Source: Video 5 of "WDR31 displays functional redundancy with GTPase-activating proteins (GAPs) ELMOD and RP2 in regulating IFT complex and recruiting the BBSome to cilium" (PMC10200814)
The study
The authors work with living C. elegans, whose ciliated sensory neurons carry intraflagellar transport (IFT), the two-way movement of protein complexes along cilia. They remove three genes, wdr-31, elmd-1 (ELMOD orthologue) and rpi-2 (RP2 orthologue), and examine cilia and IFT proteins.

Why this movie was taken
It is one of a set following different GFP-tagged IFT proteins. Here the marker is IFT-140::GFP, a component of IFT complex A, expressed from a multiple-copy transgene and shown in greyscale. After a title card, three panels appear side by side: wild type on the left, and two panels under one label, the triple mutant wdr-31(tm10423);rpi-2;elmd-1. Brackets mark the cilia base; the arrowhead in the wild-type panel has no written label. The related figures show tail (phasmid, PHA/PHB) cilia, so these are probably the same, though the frames do not say so. The methods give epifluorescence at three frames per second, up to 120 frames, on anaesthetised worms; playback speed is not stated and no clock is visible in the frames provided. Scale bar 3 µm.

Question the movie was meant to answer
Where is IFT-140::GFP found in the cilia, and how does it move, in each genotype?

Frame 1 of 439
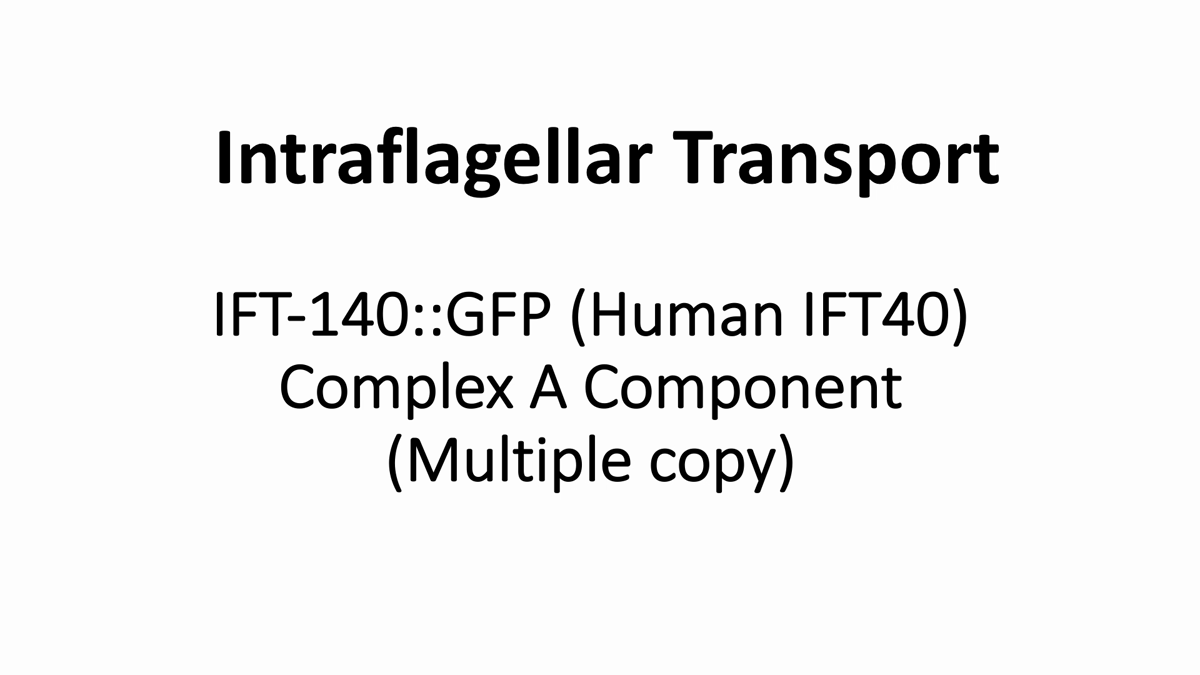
The system is the sensory cilium of C. elegans neurons, probably the phasmid neurons of the tail, where each dendrite ends in a microtubule-based cilium that makes no protein of its own and depends on intraflagellar transport. From other work in worms, kinesin-II and OSM-3 carry IFT trains from the ciliary base toward the tip, and dynein-2 brings them back. IFT-140 belongs to complex A, which rides in both directions, is especially needed for the return journey, and also helps admit membrane proteins. IFT-140::GFP should therefore mark the pool at the base, where trains assemble, and the trains moving along the axoneme.

The experiment asks whether that cycle survives loss of WDR-31, ELMD-1 and RPI-2. Relatives of ELMD-1 and RPI-2 act as GTPase-activating proteins for ARL-family GTPases, so their loss could plausibly disturb loading, entry or return of IFT cargo. Stalled return would tend to leave IFT-140 along the shaft or at the tip; failed entry would hold it at the base.

No cilium is visible yet: the title card only names the marker (its "IFT40" presumably means human IFT140) and the multiple-copy transgene, which may raise IFT-140 above its natural level. The state of transport in either genotype remains unknown.

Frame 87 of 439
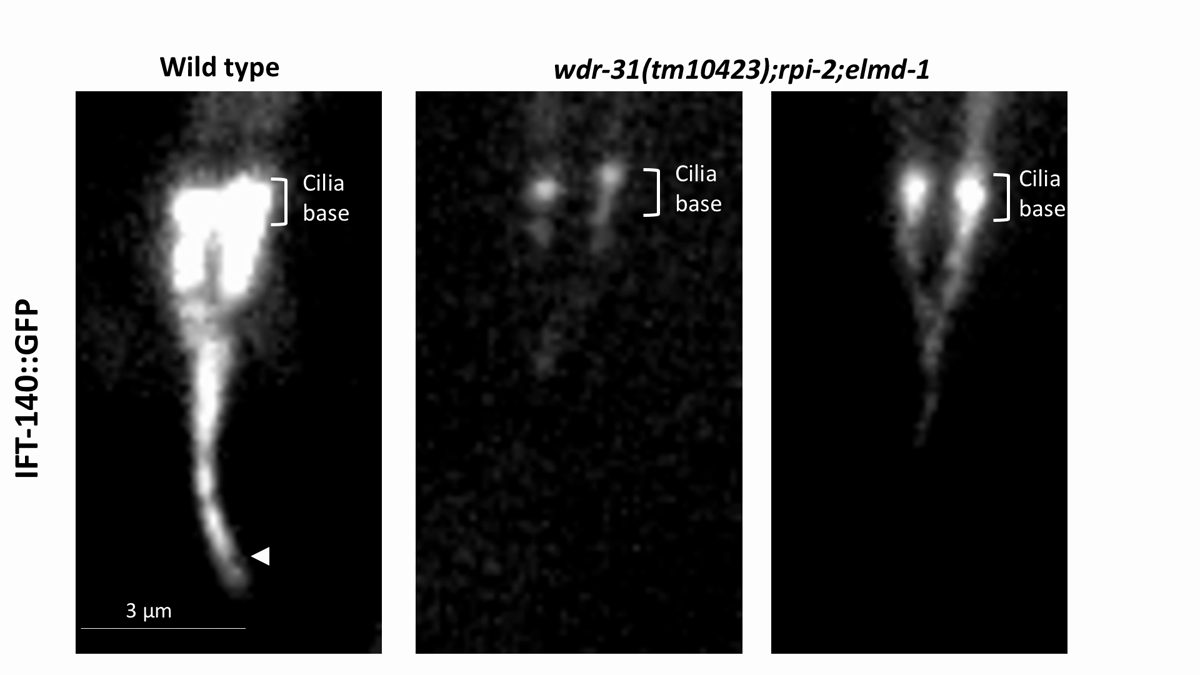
IFT-140 occupies the whole visible cilium in the wild type but fades out early in the triple mutants. Two cilia join into one bundle in the wild type and the better-lit mutant, as expected for a PHA/PHB phasmid pair. Wild-type neurons hold a large IFT-140 pool at the ciliary base, and IFT-140 fills the shaft to about 7 µm beyond it. Both mutants keep a compact basal pool, but IFT-140 thins out by roughly 3.5–4.5 µm, if the panels share one scale.

Neither mutant shows IFT-140 piled up at its far end, which argues against a simple return block. More likely, little complex A enters or travels far, perhaps never reaching the distal segment; a shortened axoneme would look similar. IFT-140::GFP cannot show where the axoneme ends. Multi-copy expression may vary between worms, and the wild-type base is saturated, so pool sizes cannot be compared. One frame of cilia shows distribution, not train movement.

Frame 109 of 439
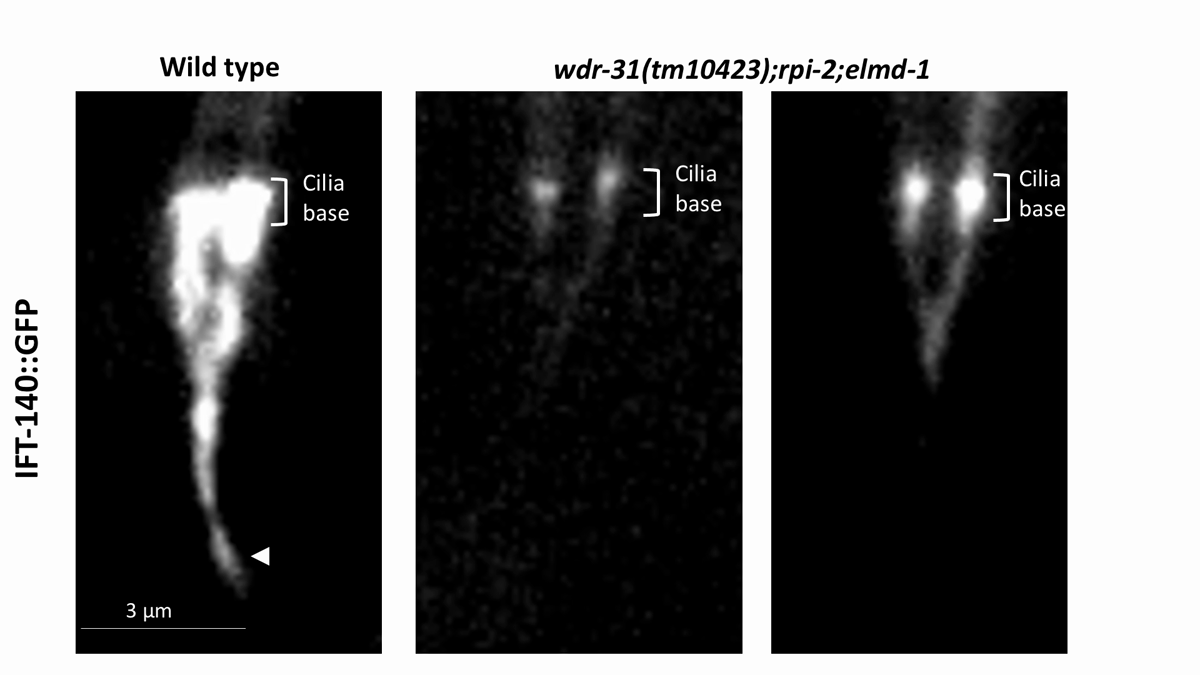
Wild-type neurons are sending IFT-140 tipward in discrete clusters, so the shaft that looked uniformly filled is a crowded stream of trains. A dense stretch just beyond the junction of the two cilia and the gap ahead of it both shift roughly 1 µm toward the tip, fitting kinesin-driven transport. Behind them, a cluster becomes distinct from the basal pool in one cilium and advances toward the junction, probably a newly dispatched group of trains. Any returning trains are hidden among these.

The triple mutants are transporting too. In the better-lit mutant, a cluster leaves one base and advances from about 1.3 to 3 µm, at roughly 0.9 µm/s if images are a third of a second apart, so complex A enters and moves tipward. The main signal ends near 3.5 µm, but a faint spot remains near 4.6 µm until just before the end, so the cilium is sparsely occupied beyond the junction and the fade-out point does not mark its end. In the dim mutant, a faint cluster also leaves one base and reaches about 1.6 µm, roughly half that speed. Loss of the three genes therefore does not stop loading or entry; a fading background of labelled protein could reflect bleaching as well as departure.

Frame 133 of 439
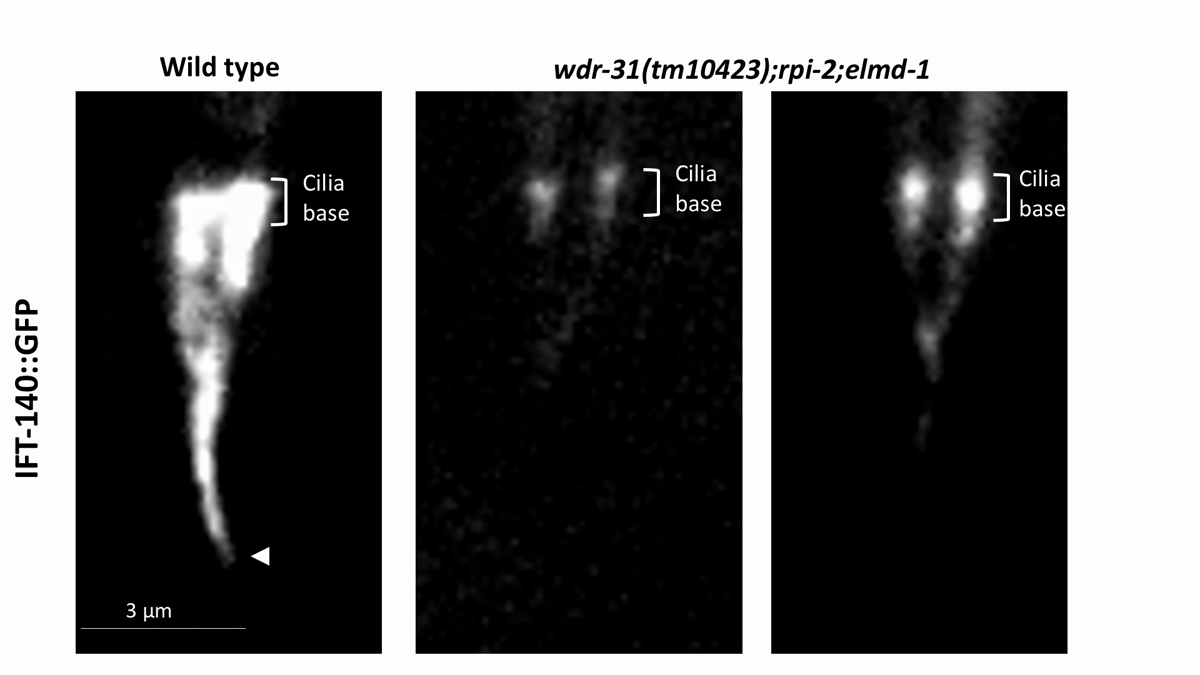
Wild-type neurons complete a dispatch cycle here. The cluster approaching the junction enters the shared shaft and joins the dense stretch, whose leading edge advances about 1 µm toward the tip. Ahead of it a separate group moves out along the thin distal shaft, at about 0.6 µm/s if images are a third of a second apart. Behind it both cilia thin out, while IFT-140 in one lengthens beyond the basal pool, probably the next group of trains loading. The most distal IFT-140 fades slightly, as if earlier trains had turned back, though no returning train can be followed.

The better-lit mutant sends trains through the junction. One cluster advances beyond it and supplies a faint spot about 4.6 µm from the base, which then stays nearly in place. Behind it, the partner cilium launches a second cluster that runs from about 0.8 to 2.6 µm at close to 1 µm/s. Anterograde motors therefore work without WDR-31, ELMD-1 and RPI-2, and bleaching alone cannot explain the earlier fading. The stalled spot suggests a pause or barrier; in companion movies of this genotype, the IFT-B protein OSM-6 is parked about 4.3 µm from the base, with more near 7 µm, so a short axoneme is the less likely reading. In the dim mutant, the faint cluster seen earlier continues to the junction at about 2.8 µm.

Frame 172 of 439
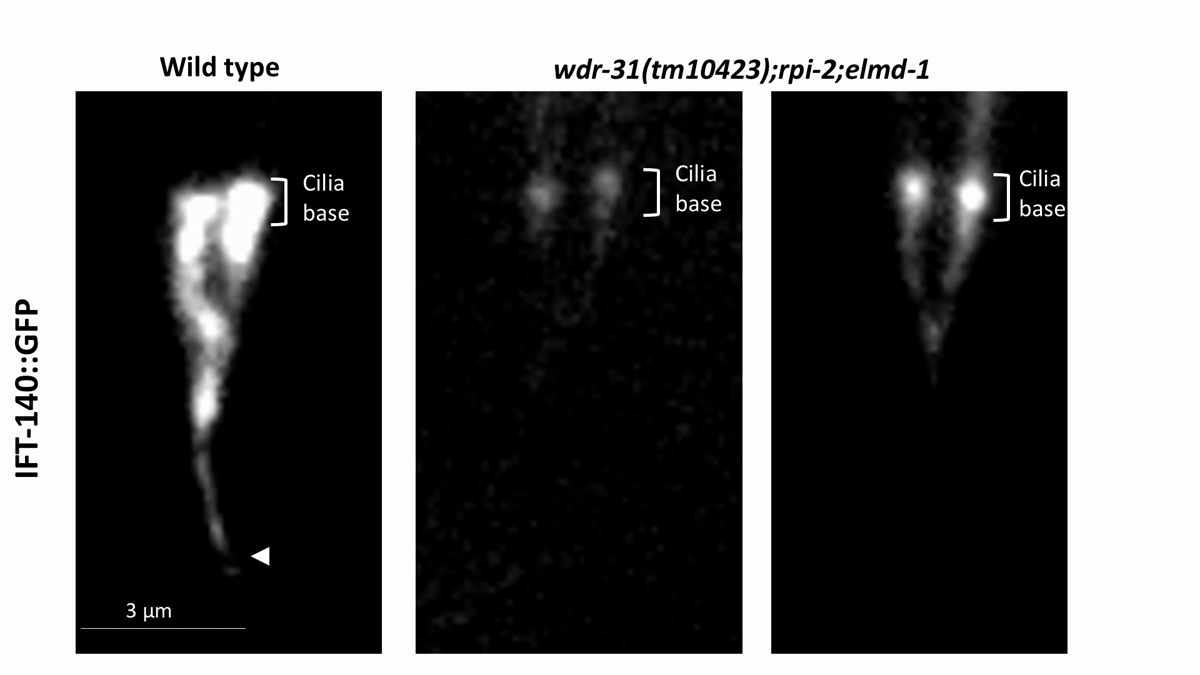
Wild-type neurons push IFT-140 to the ciliary tip, then let the distal cilium nearly empty while new trains leave the base. The separate distal patch is itself a tipward group: it runs from about 5 to 6.5 µm at roughly 0.6 µm/s, if images are a third of a second apart, before thinning to a faint thread reaching about 7 µm. Meanwhile the complex lengthening beyond one basal pool separates as a cluster, runs to the junction and enters the shared shaft, supporting the loading interpretation; the partner cilium then extends its own cluster to the junction. Dynein-2 has probably carried earlier trains back, but no single return track is clear; a focus shift could contribute. Supply therefore seems to come in bursts.

In the better-lit mutant, the distal spot vanishes, so it was transient and not a lasting build-up. Successive clusters still travel tipward: the one beyond the junction continues to about 3.4 µm, and another moves from about 1 to 3.3 µm at about 0.6 µm/s. Each fades as it passes the junction, leaving a reach near 3.5 µm. The mutant therefore keeps dispatching complex A, but little of it remains detectable farther out. The dim mutant shows no cluster that can be followed.

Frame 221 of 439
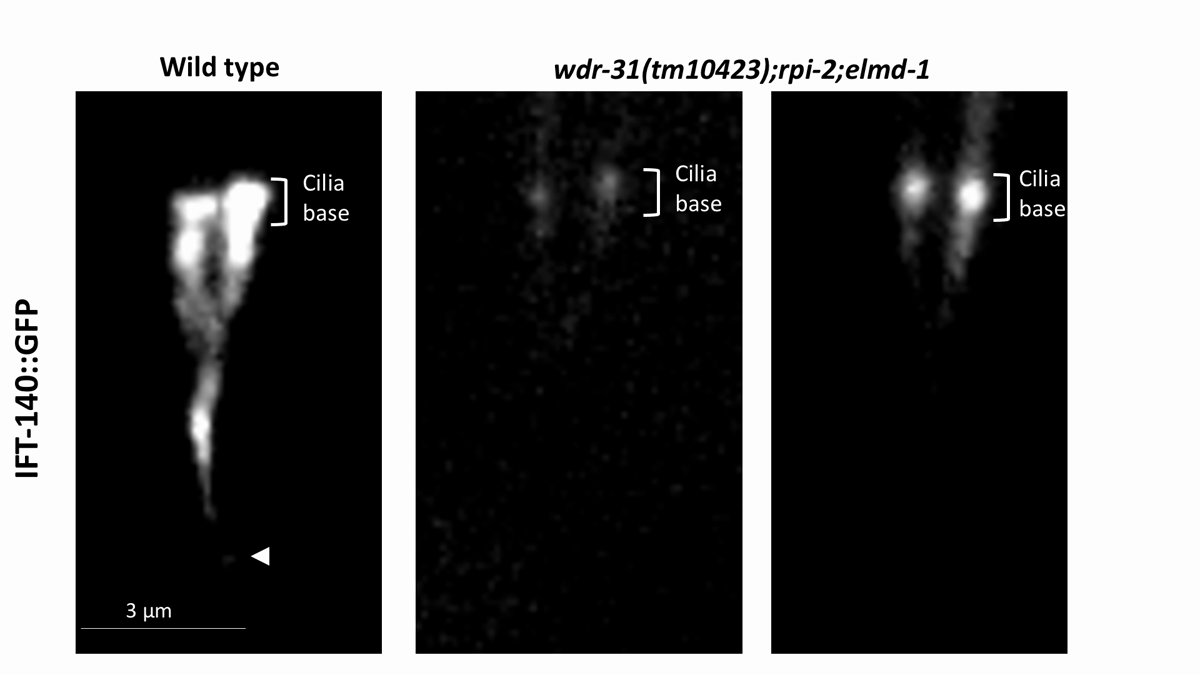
Wild-type neurons now show both directions of the cycle. First the dense stretch beyond the junction spreads tipward until complex A lines the thin distal shaft, and a gap opens behind it. A new cluster from one cilium then crosses the junction. From about 203 a distal patch moves back toward the base, from about 5.9 to 4.9 µm, at close to 0.6 µm/s if images are a third of a second apart. This is a returning group, presumably carried by dynein-2, and it helps empty the last micron or so. It approaches the next dense stretch, which climbs from about 3.1 to 3.9 µm.

The density near 4 µm therefore comes partly from outgoing and returning trains converging. Crowding at the middle-to-distal segment boundary, where the signal thins, could add to it, but that position is my inference; from other work, kinesin-II is already being replaced by OSM-3 just beyond the transition zone (PMC11043347).

In the better-lit mutant, a small group moves out past the junction from about 3 to 4.3 µm by 188, then vanishes, and later groups reach about 3.3 µm before the signal falls back to about 2.5 µm. Complex A can thus pass the usual fade-out point, though rarely in detectable amounts. Its basal pools persist; the dim mutant only flickers.

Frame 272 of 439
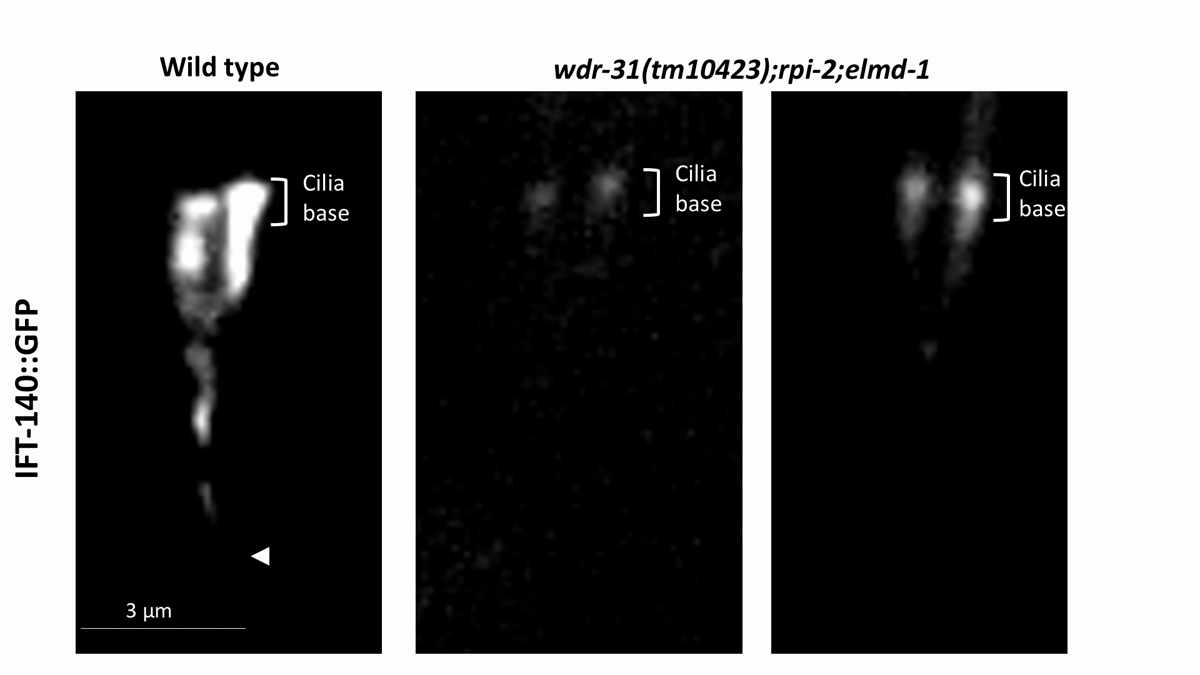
Wild-type neurons run another fill-and-empty cycle of the distal cilium. The returning group meets the outgoing dense stretch about 4.2 µm from the base, so the brief hold there is at least partly two streams crossing. IFT-140 then lines the thin shaft again almost to the arrowhead. A gap opens behind the distal group, which runs on from about 5.7 to 6.2 µm while shrinking, then disappears near the tip. A new dense stretch sits near 4 µm, and a faint distal patch moves outward again by the end. Repeated gathering near 4 µm fits slowing at the middle-to-distal boundary, though crossing trains or better focus there could contribute. Meanwhile, IFT-140 extends from one basal pool toward the junction, probably the next trains entering.

In the better-lit mutant, one cilium launches two successive clusters. The first moves from about 0.8 to 2.5 µm; the second leaves the same base and reaches the junction, producing the brief join of both cilia and then the small spot near 3 µm. Both travel at about 0.7–0.8 µm/s if images are a third of a second apart. Dispatch therefore persists, but each cluster fades near 3 µm. One basal pool dims, possibly through bleaching or focus. The dim mutant is still untrackable.

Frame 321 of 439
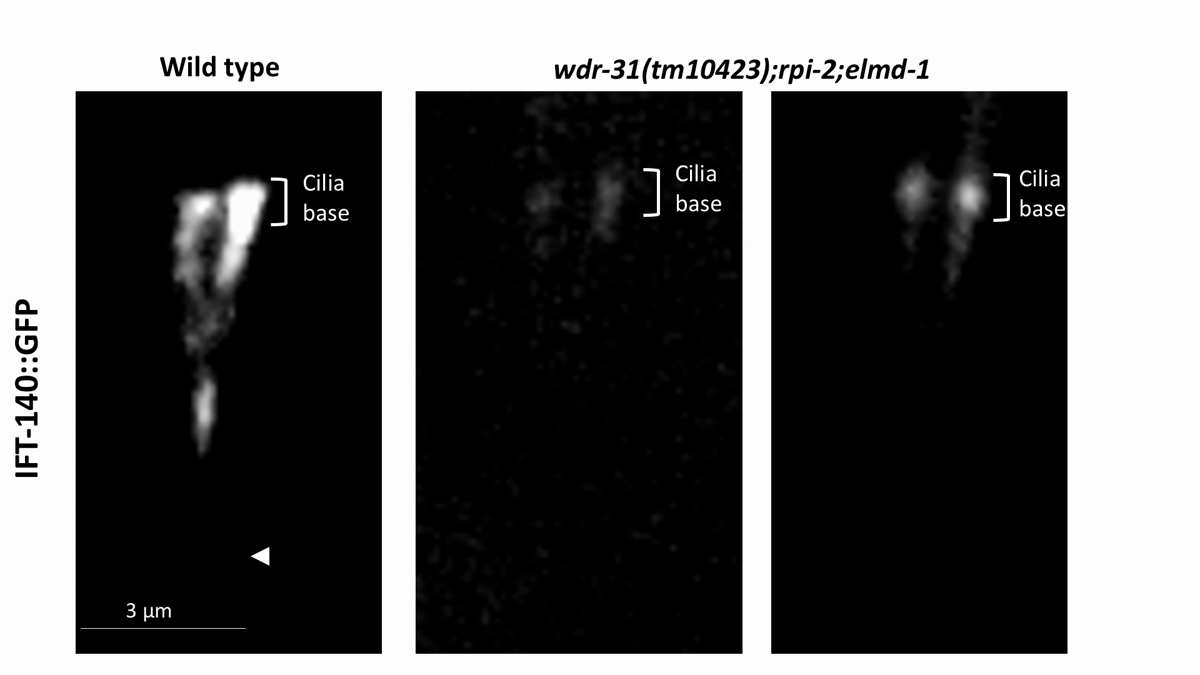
Wild-type neurons move IFT-140 both ways through the shared shaft. A cluster extending from one basal pool separates and climbs from about 1.3 to 3.2 µm, at roughly 0.5 µm/s if images are a third of a second apart. At the same time, the dense group near 4 µm moves back toward the base to about 3 µm at a similar speed, a second returning group and again presumably dynein-2 cargo. The two meet, so the compact dense group about 3 µm from the base is a crossing or merger of outgoing and returning trains. Afterwards a compact group shifts outward to about 3.7 µm, leaving a gap behind, and more IFT-140 is extending from the same pool. Earlier, a thinning group ran out to almost 6 µm and vanished there, leaving the distal cilium nearly empty; bleaching or focus could prolong that emptiness.

In the better-lit mutant, faint clusters still advance from both cilia, and one reaches about 2.7 µm near frame 302 before fading; by the end clear signal stops just short of 2 µm. The basal pools persist but have lost roughly half their brightness, so weak trains may now fall below detection. The shrinking reach cannot by itself show falling supply. In the dim mutant, even the basal pools approach the noise.

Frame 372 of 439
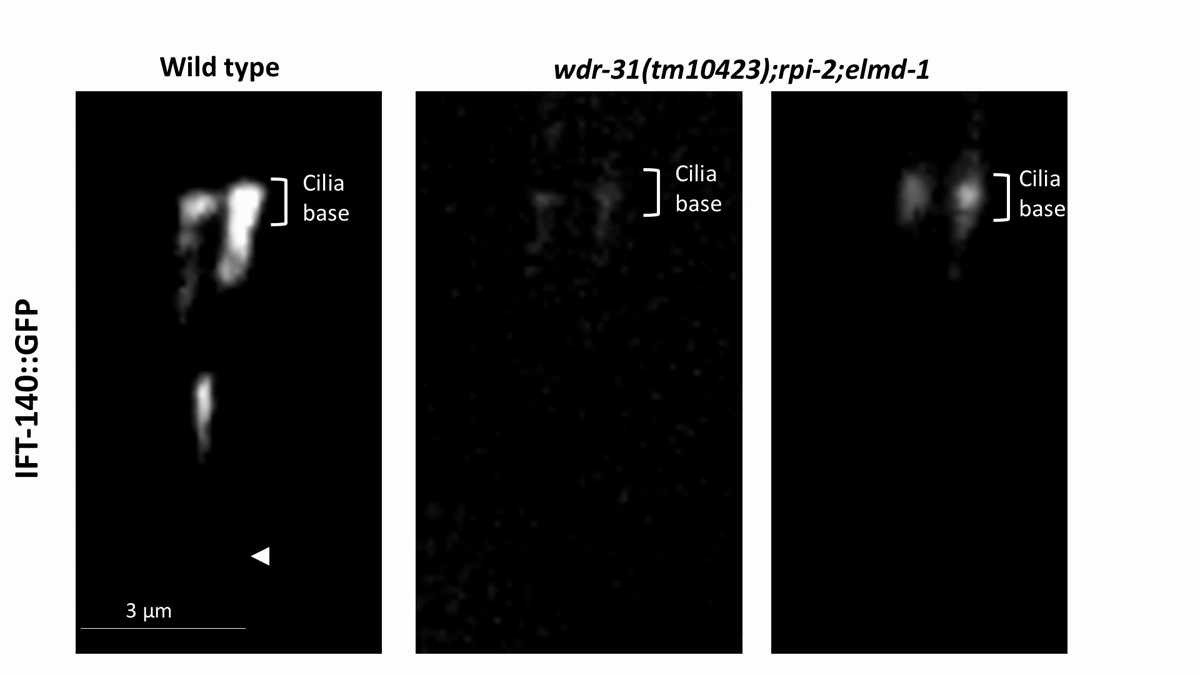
Wild-type neurons deliver IFT-140 well into the distal cilium again, so bleaching alone cannot explain the emptiness noted last time. The group near 3.7 µm stretches into a thin thread, then its leading part separates and reaches almost 6 µm before fading, with no visible retreat; dynein-2 return, dispersal or focus could explain that loss. Meanwhile, complex A from both cilia meets at the junction, condenses in the shared shaft and catches a slower cluster that stays near 3.9–4.1 µm. No returning group is seen to meet that cluster, so this strengthens the case for a real pause in mid-shaft. The distal group moves at about 0.6 µm/s and the group behind at about 0.4 µm/s, if images are a third of a second apart. That difference is expected if slow kinesin-II gradually gives way to fast OSM-3 toward the tip, as known from other work. A thin stream is already leaving one base.

In the better-lit mutant, small groups of IFT-140 still leave the basal pools, but nothing detectable passes about 2.2 µm, and the partner shaft fades. Entry persists weakly, although bleaching now limits what this absence can show. The dim mutant remains untrackable.

